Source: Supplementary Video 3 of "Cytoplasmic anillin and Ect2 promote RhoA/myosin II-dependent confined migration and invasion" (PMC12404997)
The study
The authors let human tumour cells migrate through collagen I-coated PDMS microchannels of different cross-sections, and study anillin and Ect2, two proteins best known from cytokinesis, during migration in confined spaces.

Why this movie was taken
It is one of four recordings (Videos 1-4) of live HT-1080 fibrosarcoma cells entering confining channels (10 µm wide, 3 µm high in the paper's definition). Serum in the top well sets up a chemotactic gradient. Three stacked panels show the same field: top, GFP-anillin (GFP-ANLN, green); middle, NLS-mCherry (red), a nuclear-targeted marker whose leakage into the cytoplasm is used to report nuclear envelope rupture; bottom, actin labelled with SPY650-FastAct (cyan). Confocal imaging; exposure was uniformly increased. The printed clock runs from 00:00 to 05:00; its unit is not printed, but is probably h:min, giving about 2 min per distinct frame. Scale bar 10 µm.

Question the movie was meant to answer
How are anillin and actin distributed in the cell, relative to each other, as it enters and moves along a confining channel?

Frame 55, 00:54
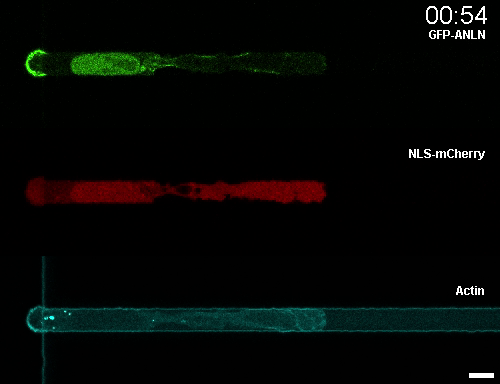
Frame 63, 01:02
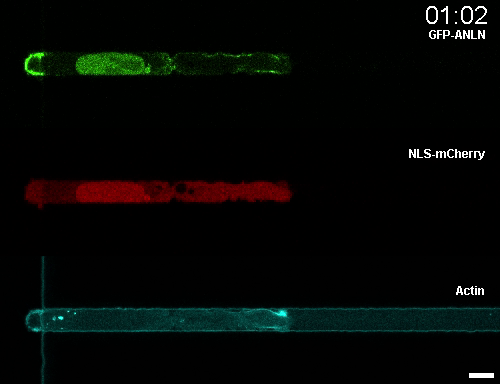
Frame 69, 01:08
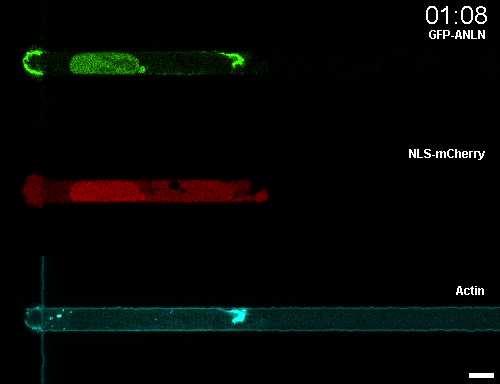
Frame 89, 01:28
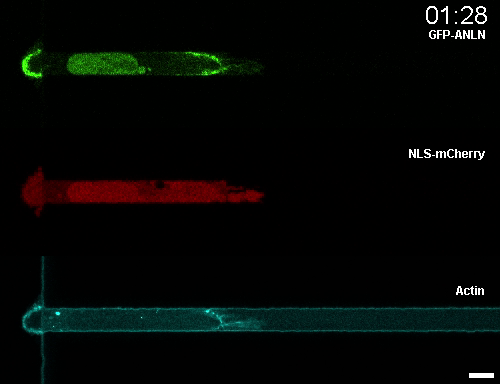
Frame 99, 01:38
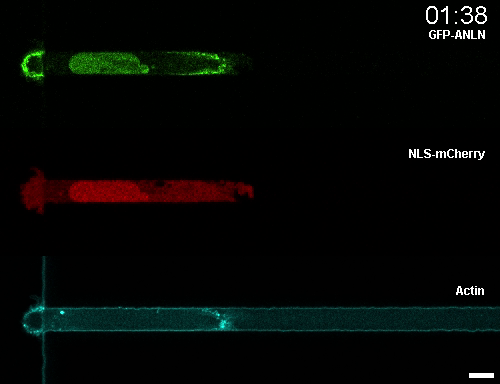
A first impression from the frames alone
The front turns into a second rear: dense actin comes first, anillin joins later and outlasts it. The frames show the collapsing front gathering an intense actin focus at one corner by 01:00-01:02, while anillin lies mainly along the flanks behind it. Both condense into one hook at 01:08. Anillin then stays as a cup (01:24-01:28) while the actin focus thins to a line. This order suggests that anillin is recruited to, or swept in with, an already contracting actin network and then stabilises it, so it probably does not start the conversion. In cytokinesis anillin links F-actin, myosin, septins and RhoA. A retracting interphase front that builds the same kind of cortex gives the cell two opposed rears, a possible cause of its stall.

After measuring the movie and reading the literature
Collapsing cell front: actin peaks first, anillin lingers
In the three recorded cancer cells whose front drew back inside a narrow channel, actin clumped at the tip and faded faster than anillin, and in two of them anillin also reached its peak several minutes later.

What is not shown comes first. No myosin or RhoA was imaged in these movies and nothing was perturbed, so contraction at the front, stabilisation by anillin and a cause for the stall remain untested. Everything below rests on three cells.

In the main movie the front draws back about 29 µm in 16 min. Actin speckles appear at the tip at 56 min and fuse into a clump by 58-60 min; anillin is then weakly raised at the tip and mostly on the flanks. At the clump actin reaches half its rise near 58 min and anillin near 64 min, though their first rises differ by only about one sample. They share one hook at 66-70 min. Actin then fades; anillin dips to half and recovers, so the cap becomes anillin-rich. Actin is clipped near its peak, so its exact peak and decay are uncertain.

Video 1 gives the clean case. Almost unclipped, both signals begin to rise together at 48-52 min, but actin peaks at 52-54 min and anillin at 74 min. Video 4 shows six front bursts: anillin peaks with actin in four and later in two. Choosing bursts at actin peaks biases the decay comparison, so I repeated it with bursts chosen at anillin peaks and at the summed signal. Anillin still kept more signal in 3 of 3 and 6 of 6. Video 2, without a collapse, has no front cap. So faster loss of actin holds in 3 of 3 cells, a later anillin peak in 2 of 3, and an onset lag in one at most.

Where does the anillin come from? In Video 1 the amount ahead of the nucleus stays within about 11% of its mean while the share in the cap rises from 10% to 62%: local gathering, not import. In the main movie this test fails to be clean, as the total falls by about 30% and then rises; there, part of the late joining is geometry, because the tip retracts onto a nearly stationary ribbon. Two caps need not stall a cell: Video 1's front cap disperses and the front re-advances.

The source paper already has much of this. Extended Data Fig. 1f shows a front drawing back into an actin-bright cup after nuclear rupture; the text reports concurrent anillin and actin at both poles, plotted only for the rear; its model has actomyosin recruiting anillin. What remains is a modest refinement: at a collapsed front, actin leaves sooner than anillin.

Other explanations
1. Simultaneous recruitment, with lag from clipping or display gain (25%). For: 4 of 6 Video 4 bursts, common onset in Video 1, paper's 'concurrent'. Against: Video 1 peak lag without clipping; faster actin loss in all 3 cells.
2. Geometry: the tip clump retracts onto a stationary anillin-lined flank. Likely part of the main-movie lag (ribbon fixed); about 10% as the whole account. Against: in Video 1 both proteins lie on one side cable and still separate in time.
3. Nuclear anillin supplies the cap. About 5-10% for the first collapse, not excluded in the main movie because the total there is not constant and the nucleus had already leaked by 24-36 min. Against: Video 1's front total is flat and its nucleus stays bright. Later growth of the main-movie cap (near 180-200 min, as nuclear anillin is lost) fits this rival.
4. Artefact (focus, bleaching, bleed-through, duplicates): under 5%. Retraction is seen independently in mCherry, rear actin does not fall, channels diverge within one slice.
5. Anillin starts the clump: about 3%; not seen first in any burst, but under 2 min cannot be excluded.

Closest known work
PMC12404997 (source, opened): nearest. Same movies; two opposed anillin/actin poles, actin-bright front cup after rupture, actomyosin-dependent anillin recruitment. Left as new: actin fading faster than anillin at a collapsed front (3 of 3 cells), later anillin peak (2 of 3), constant local pool (1 cell).
PMC10802709 (preprint, opened by keyword): same biology; no front timing in the passages returned.
Abstracts only: PMC12752515 (Rap2 recruited to retracting lamellipodia ruffles, inhibits RhoA); PMC7380942 (Rac1/Rho oscillations drive front protrusion and retraction); PMC7153896 (depolarisation and repolarisation on microlanes); PMC8319318 (anillin drives actin-bundle constriction in vitro).
A recalled lead on actin-cortex reassembly in blebs could not be opened and is untested, so the literature check is thin.

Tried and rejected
- Window at the outermost tip: loses the cap once a thin bleb extends; replaced by a clump-following window.
- Cross-correlation lags: broad maxima (main 2-8 min, Video 1 about 8, Video 4 zero); event timing used instead.
- Video 4 '6 of 6, 96% v 66%' alone: biased by picking actin peaks; re-tested with other picks, direction survives, size shrinks.
- Pool constancy as a general claim: fails in the main movie, not measured in Video 4.
- Rear ratio as bleaching control: weakened by anillin clipping; rear actin alone used.
- Excess-over-cytosol anillin total: threshold drifts.
- 'Anillin absent from the early clump' and 'two rears cause the stall': not supported.

